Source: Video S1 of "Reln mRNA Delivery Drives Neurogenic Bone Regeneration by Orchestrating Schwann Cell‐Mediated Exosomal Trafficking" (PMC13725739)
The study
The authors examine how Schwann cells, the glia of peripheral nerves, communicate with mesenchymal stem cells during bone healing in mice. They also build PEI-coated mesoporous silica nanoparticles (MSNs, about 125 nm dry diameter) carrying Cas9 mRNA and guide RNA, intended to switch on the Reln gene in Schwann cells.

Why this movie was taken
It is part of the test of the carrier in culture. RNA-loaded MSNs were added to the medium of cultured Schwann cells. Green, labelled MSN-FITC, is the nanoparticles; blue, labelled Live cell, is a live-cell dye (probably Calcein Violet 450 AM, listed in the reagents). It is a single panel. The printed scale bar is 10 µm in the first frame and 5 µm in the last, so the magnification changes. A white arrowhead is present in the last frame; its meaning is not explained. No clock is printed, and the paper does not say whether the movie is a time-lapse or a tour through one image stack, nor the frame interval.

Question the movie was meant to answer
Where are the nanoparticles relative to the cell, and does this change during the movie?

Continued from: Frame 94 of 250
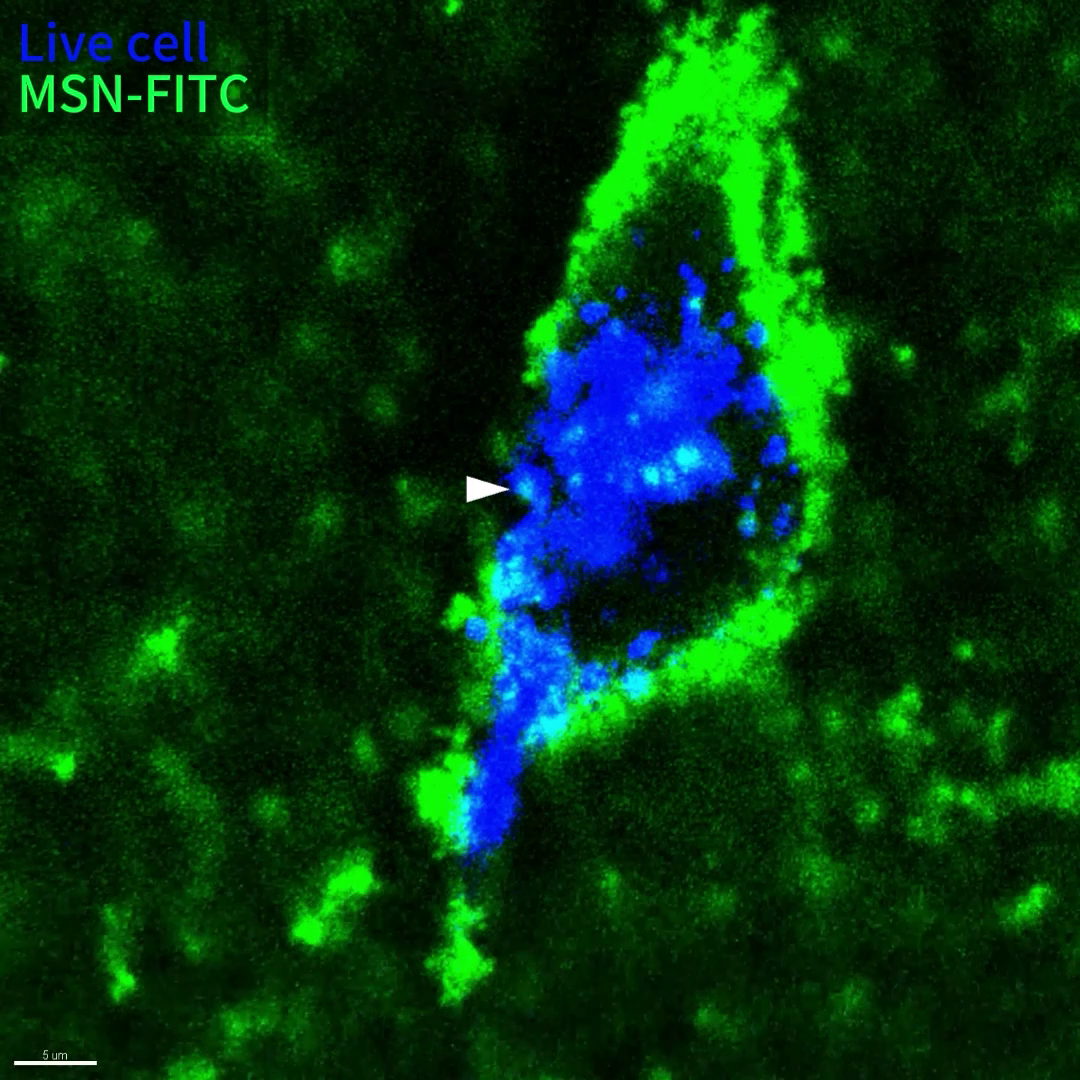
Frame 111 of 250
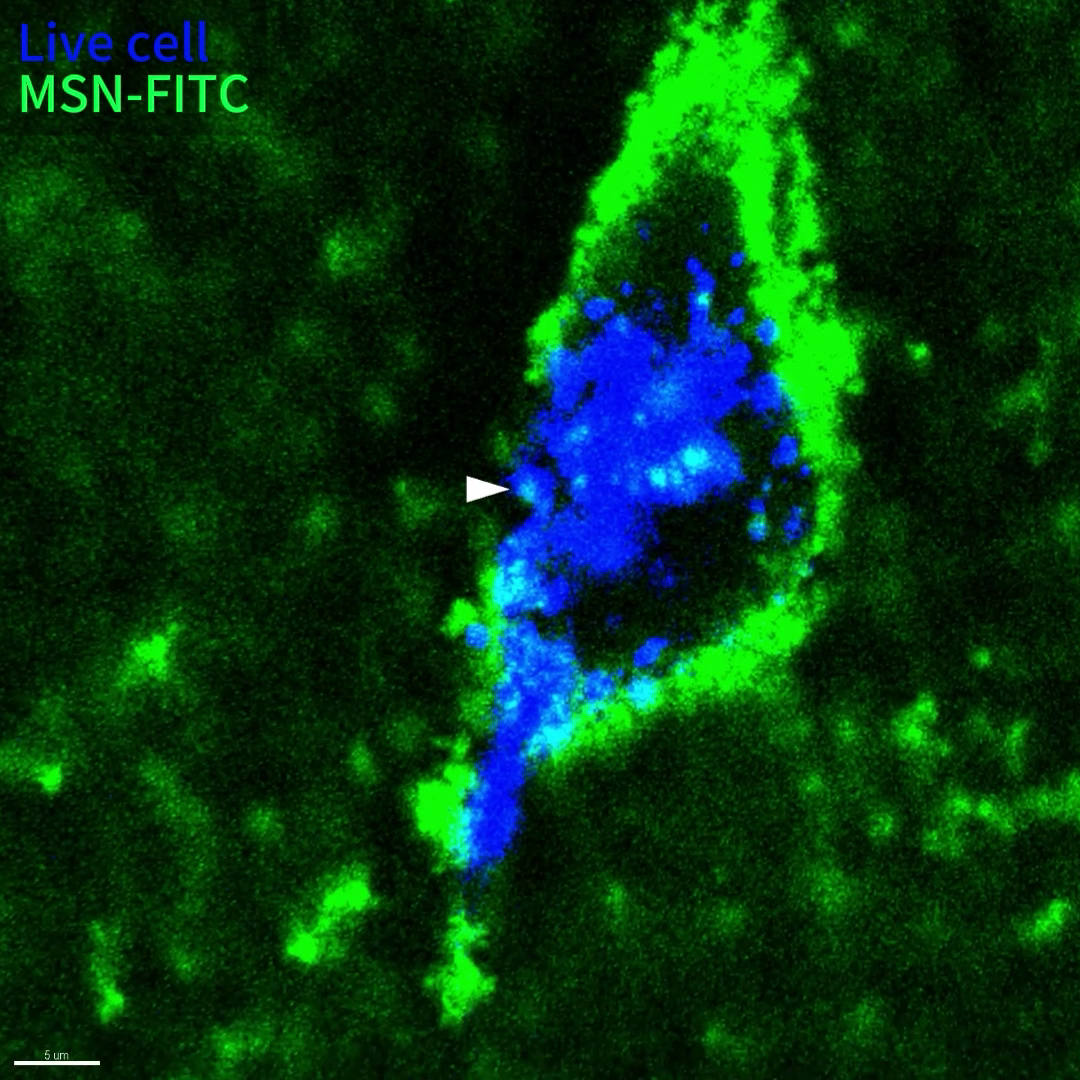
The Schwann cell shows no further vesicle movement or carrier uptake: the dye-filled bodies, the MSN-FITC rim and the marked double-signal spot keep the arrangement they reached in the last step, and the roughly 1.04-fold enlargement matches the scale bar. This second recorded moment is apparently being held too, so the stillness does not mean that transport has stopped, and one step alone cannot separate directed motor transport from random jostling.

The held view does sharpen one candidate for internalised carriers. Along the far flank of the hollow, a body about 1 µm across carries both signals and lies roughly 3 µm inside the rim, while a neighbouring dye body closer to the rim carries less MSN-FITC. Blur from the rim should favour the nearer body, so the inner one probably has its own carriers, perhaps within an endosome or lysosome. A surface cluster directly above or below it remains possible.

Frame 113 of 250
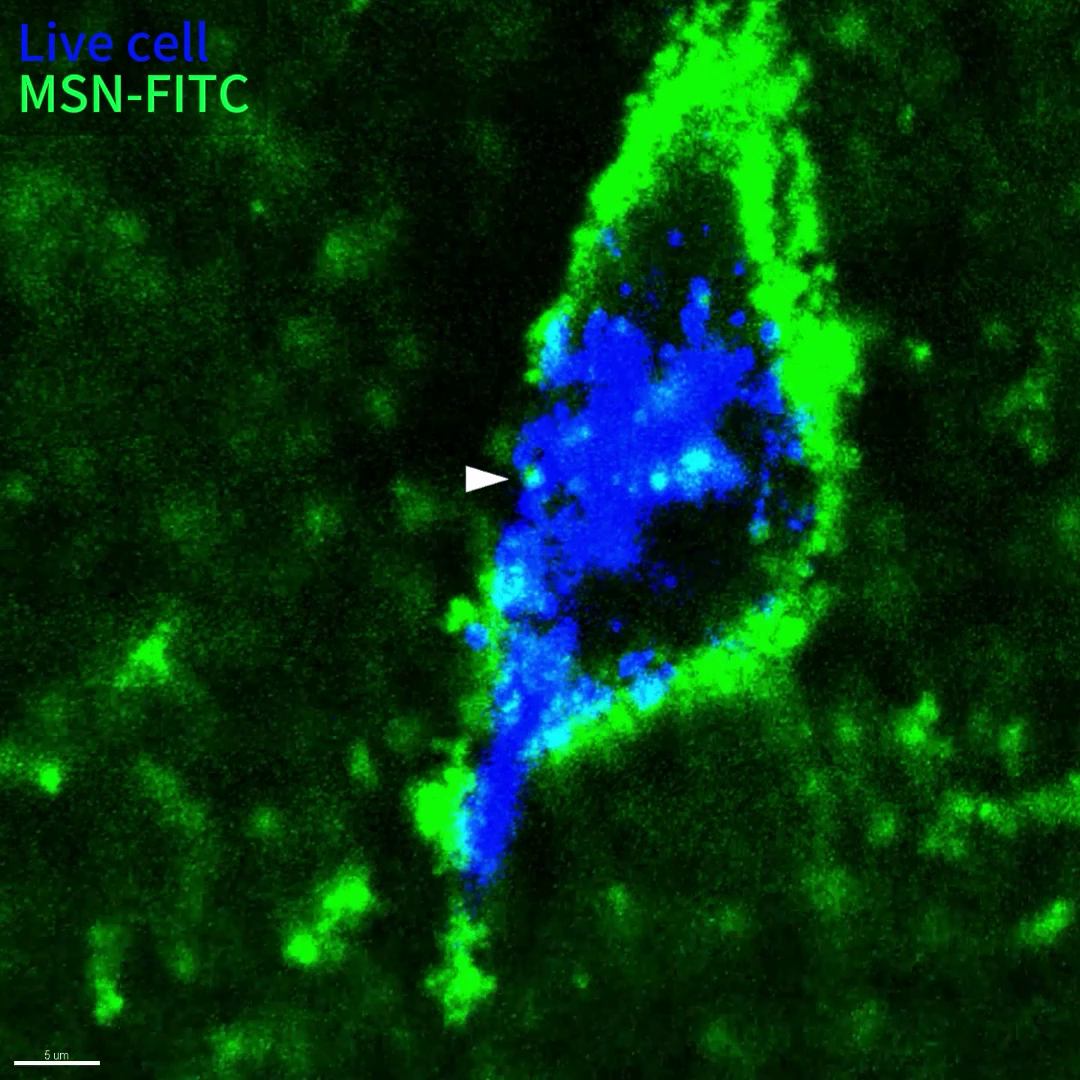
The Schwann cell has rearranged its interior again beneath a nearly fixed MSN-FITC coat, so a second real time step has passed, at unchanged magnification. Small dye-poor pockets open in the dye-filled region, and dye bodies by the far flank reshuffle into a short row. Its double-signal body stays in place, perhaps in a tethered vesicle or a stuck surface cluster.

The marked spot shifts almost 1 µm along the edge toward the broad end, the same way as before, which hints at persistent movement, though not inward. It now looks sharper and richer in MSN-FITC relative to dye. This weakens my earlier point that its signals stay together: the carriers may sit beside a dye body, although a focus shift could contribute.

On the thinly coated flank, dye now overlaps a rim patch that holds its place. Dye-filled organelles or cytoplasm probably moved against the coat, so this new overlap does not show carrier entry.

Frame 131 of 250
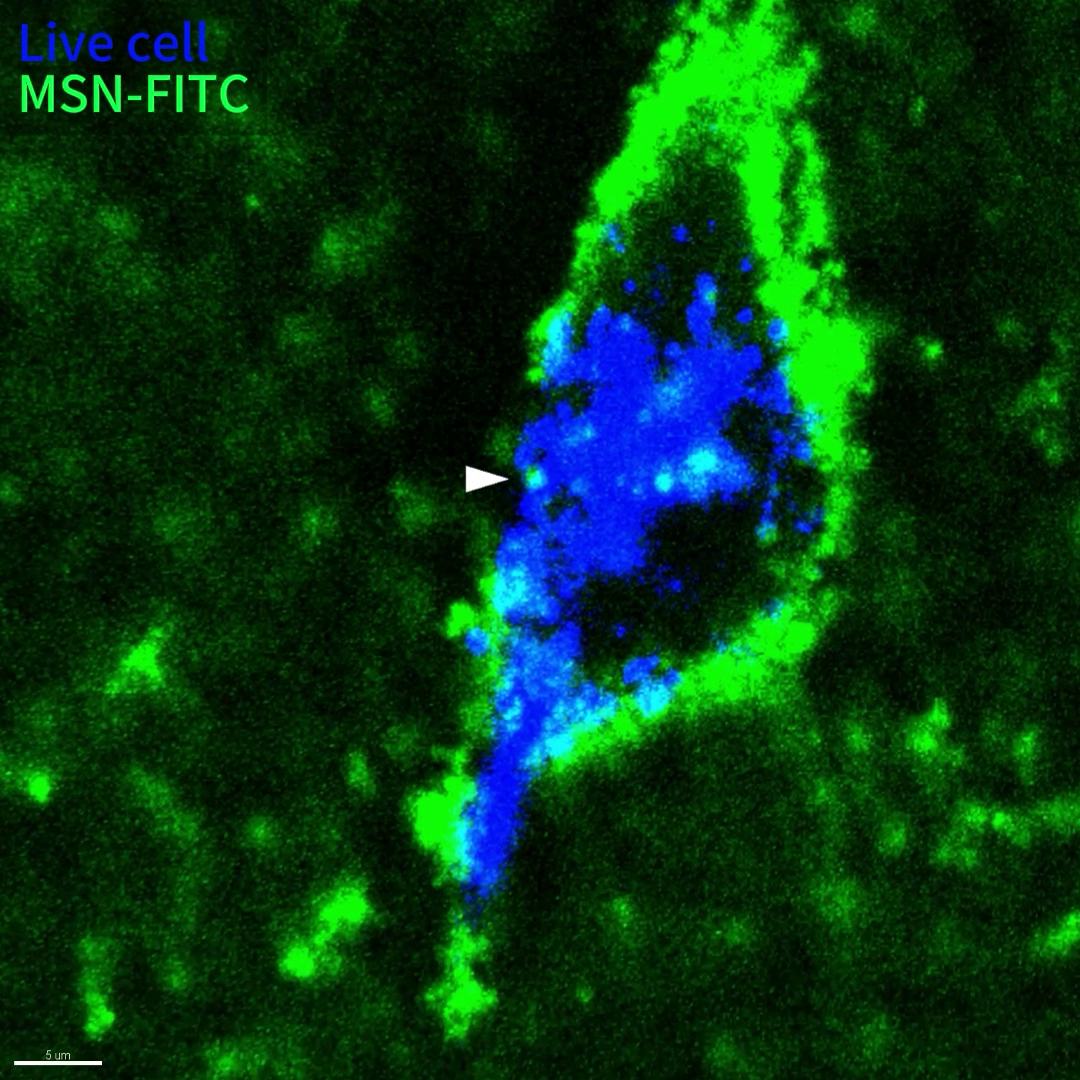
The Schwann cell shows no further vesicle movement or carrier uptake: the dye bodies, the marked spot and the MSN-FITC rim keep the arrangement of the last step, and the roughly 1.02-fold enlargement matches the scale bar. A third recorded moment is apparently being held, so the spot's drift along the edge still rests on only two steps.

The held view supports the idea of a folded surface. Along the flank near the broad end, the coat splits into two roughly parallel strands with a narrow, carrier-poor gap, as a membrane fold or ruffle coated on both faces would look, though settled aggregates could mimic it. Such folds matter for the marked spot: the coat there is nearly absent and no membrane marker shows the true cell edge, so carriers in a surface pocket and carriers in a vesicle just beneath it would look alike.

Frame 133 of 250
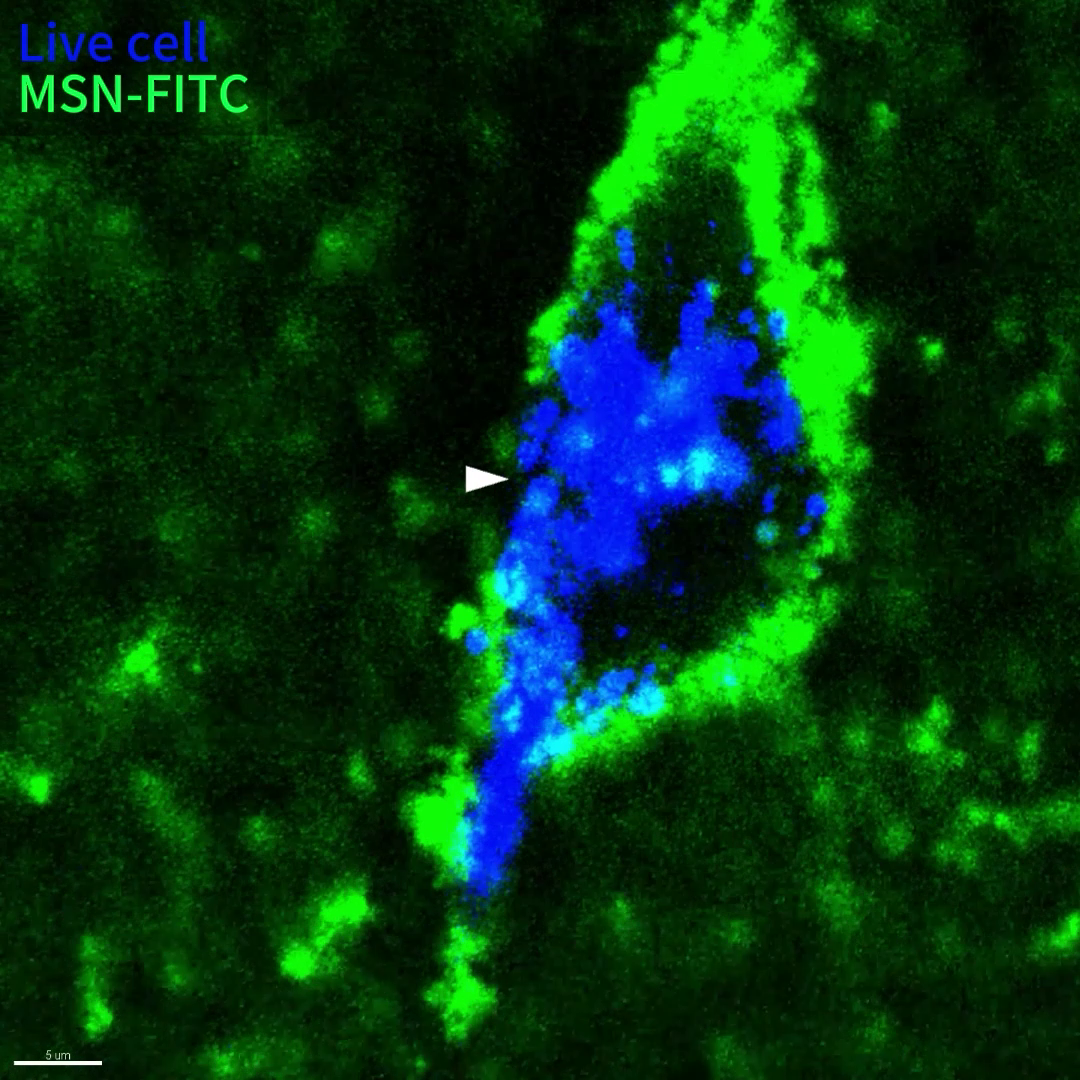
The Schwann cell's vesicles rearrange again beneath a nearly unchanged MSN-FITC coat, a third real time step at fixed magnification. The marked spot's compact, carrier-rich signal is gone, and a dye-poor gap opens beside the arrowhead. A dye body with weaker MSN-FITC now lies about 1.4 µm toward the process. The carriers may have moved back with it, left the focal plane or dispersed; FITC dimming by acid is possible but untested. The drift toward the broad end I suggested earlier therefore did not persist, and the disappearance cannot be called uptake.

On the thinly coated flank, dye has withdrawn from the rim patch it overlapped, leaving the carriers behind. This supports organelles pressing briefly against a surface coat. Where dye meets the hollow, the smaller of two carrier-rich bodies shifts about 0.5 µm toward the larger, the first clear movement of carriers deep in the dye region. By contrast, the double-signal body on the far flank of the hollow keeps its place and stands out as a rounded body about 1 µm across while its dye neighbours move away. It remains a good candidate for carriers in a vesicle, though a fixed surface cluster is possible.

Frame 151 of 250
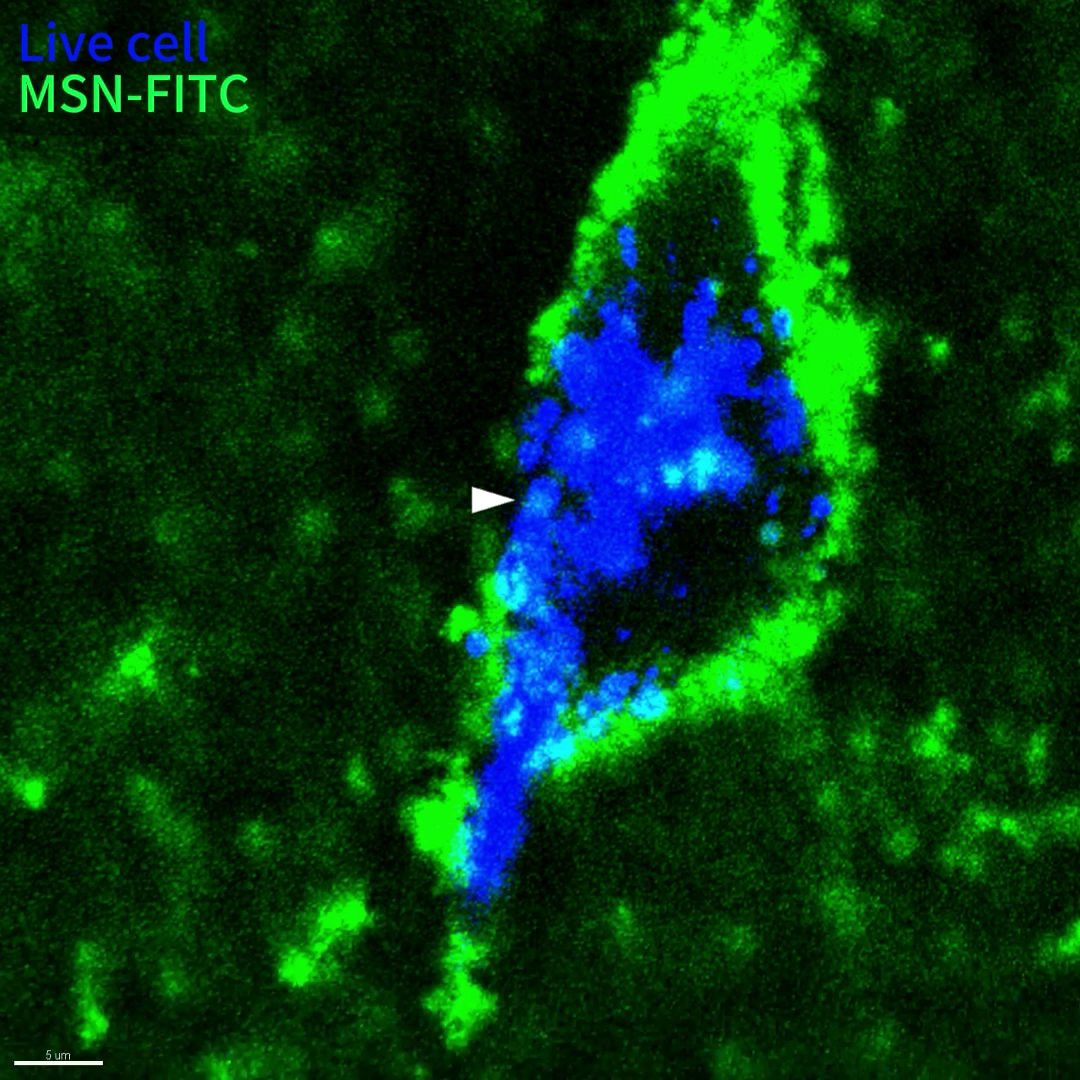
The Schwann cell shows no further vesicle movement or carrier uptake: the dye bodies, the double-signal body beside the hollow and the MSN-FITC rim keep their arrangement, and the enlargement is only about 1.01-fold. A fourth recorded moment is apparently being held.

The arrowhead has been moved to the dye body with weaker MSN-FITC, about 1.4 µm toward the process, so the authors probably read it as the marked spot after a reversal. Back-and-forth motion would suit a vesicle switching between opposing motors, or a jostled one, but the carrier signal fell sharply between moments, so its identity remains uncertain.

On the same flank, a dye body about 1 µm across lies just outside the thin MSN-FITC strip, beside a clump. It could sit in a bleb or membrane fold, or be a released vesicle. The coat is therefore not a reliable cell boundary here, and position relative to it cannot by itself prove entry.

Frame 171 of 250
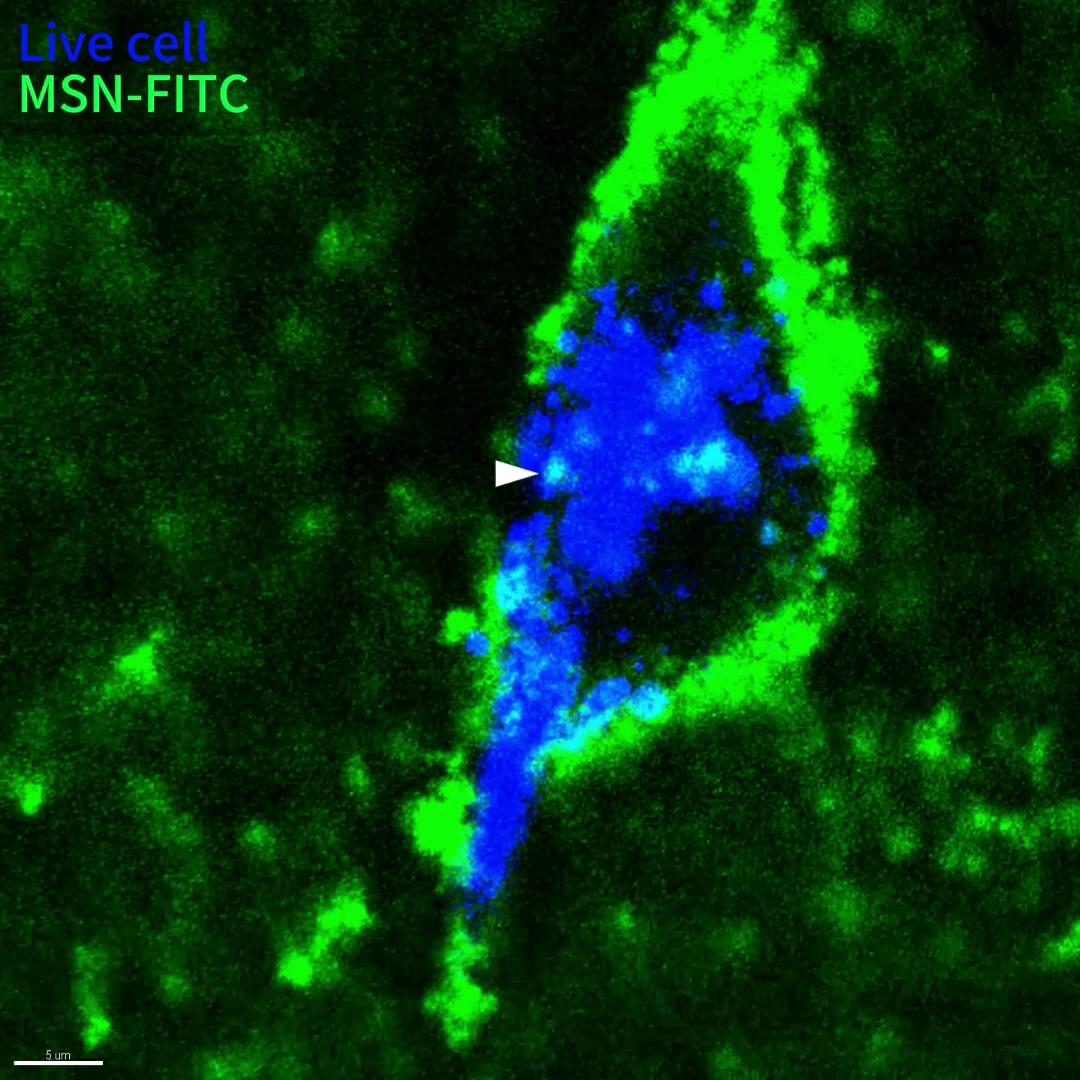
The Schwann cell's vesicles rearrange in two more real time steps, separated by a held moment, at nearly fixed magnification. In the first, the body at the arrowhead regains a compact MSN-FITC signal almost in place. In the second, this double-signal spot shifts about 2 µm, mostly along the edge toward the broad end and under 1 µm inward, if it is the same body. Dye now lies on its outer side and a gap opens behind it.

The return of signal makes acid dimming or dispersal unlikely: carriers passing through the focal plane explain it more simply. Keeping both signals through the latest shift strengthens the case for carriers in a moving vesicle; in other cells lysosomes run back and forth on opposing motors (PMC9452499), though a coated fold could also shift.

Where dye meets the hollow, the smaller carrier-rich body moves about 0.7 and then 0.5 µm, ending roughly 1.4 µm from its larger neighbour. Carriers stuck in the coat do not travel like this, so an internal vesicle is the likelier home, and the approach would suit gathering or docking. The far-flank double-signal body holds its place, perhaps tethered, while the rim stays fixed. No carrier visibly detaches from the rim, so entry itself remains unseen.

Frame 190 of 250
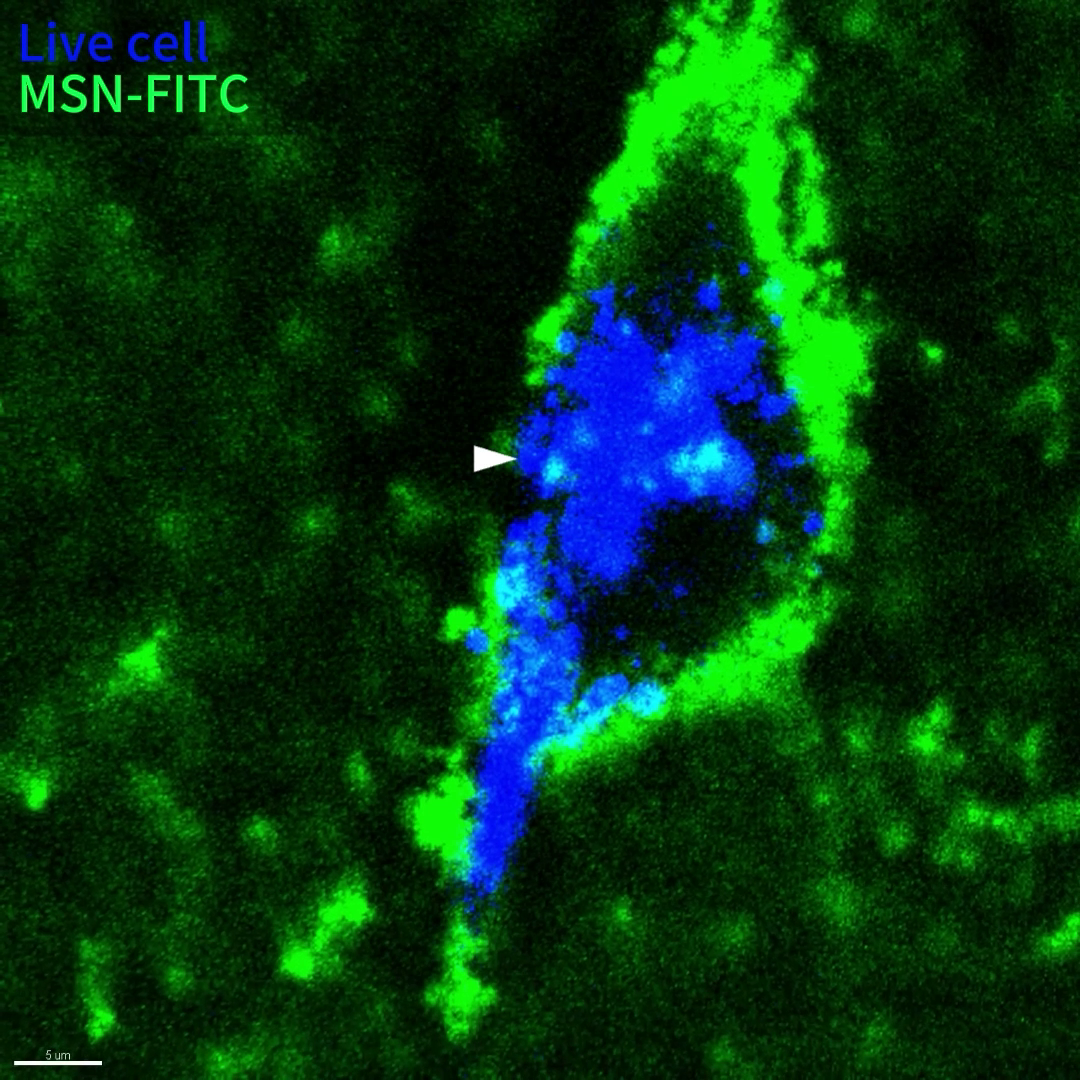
The Schwann cell shows no further vesicle movement or carrier uptake: dye bodies, double-signal spots and the MSN-FITC rim all keep their arrangement, so the latest recorded moment is apparently being held. Only the arrowhead moves, ending about 1.3 µm farther out beside a dye-rich, MSN-FITC-poor body. The marked spot itself stays put, so this is not vesicle transport.

The held view helps place two groups of carriers. The marked spot lies roughly 2 µm inside a line joining the coat on either side of it, with about 1.5 µm of dye-bearing material outside it, which favours an internal vesicle over a cluster on the outer edge. A deep membrane fold, or a cluster above or below the cell, remains possible. The largest double-signal patch, about 4 µm across, borders the hollow. If the hollow is the nucleus, this would suit late endosomes and lysosomes, which gather near the nucleus in many other cells. Neither position shows that RNA has reached the cytosol.

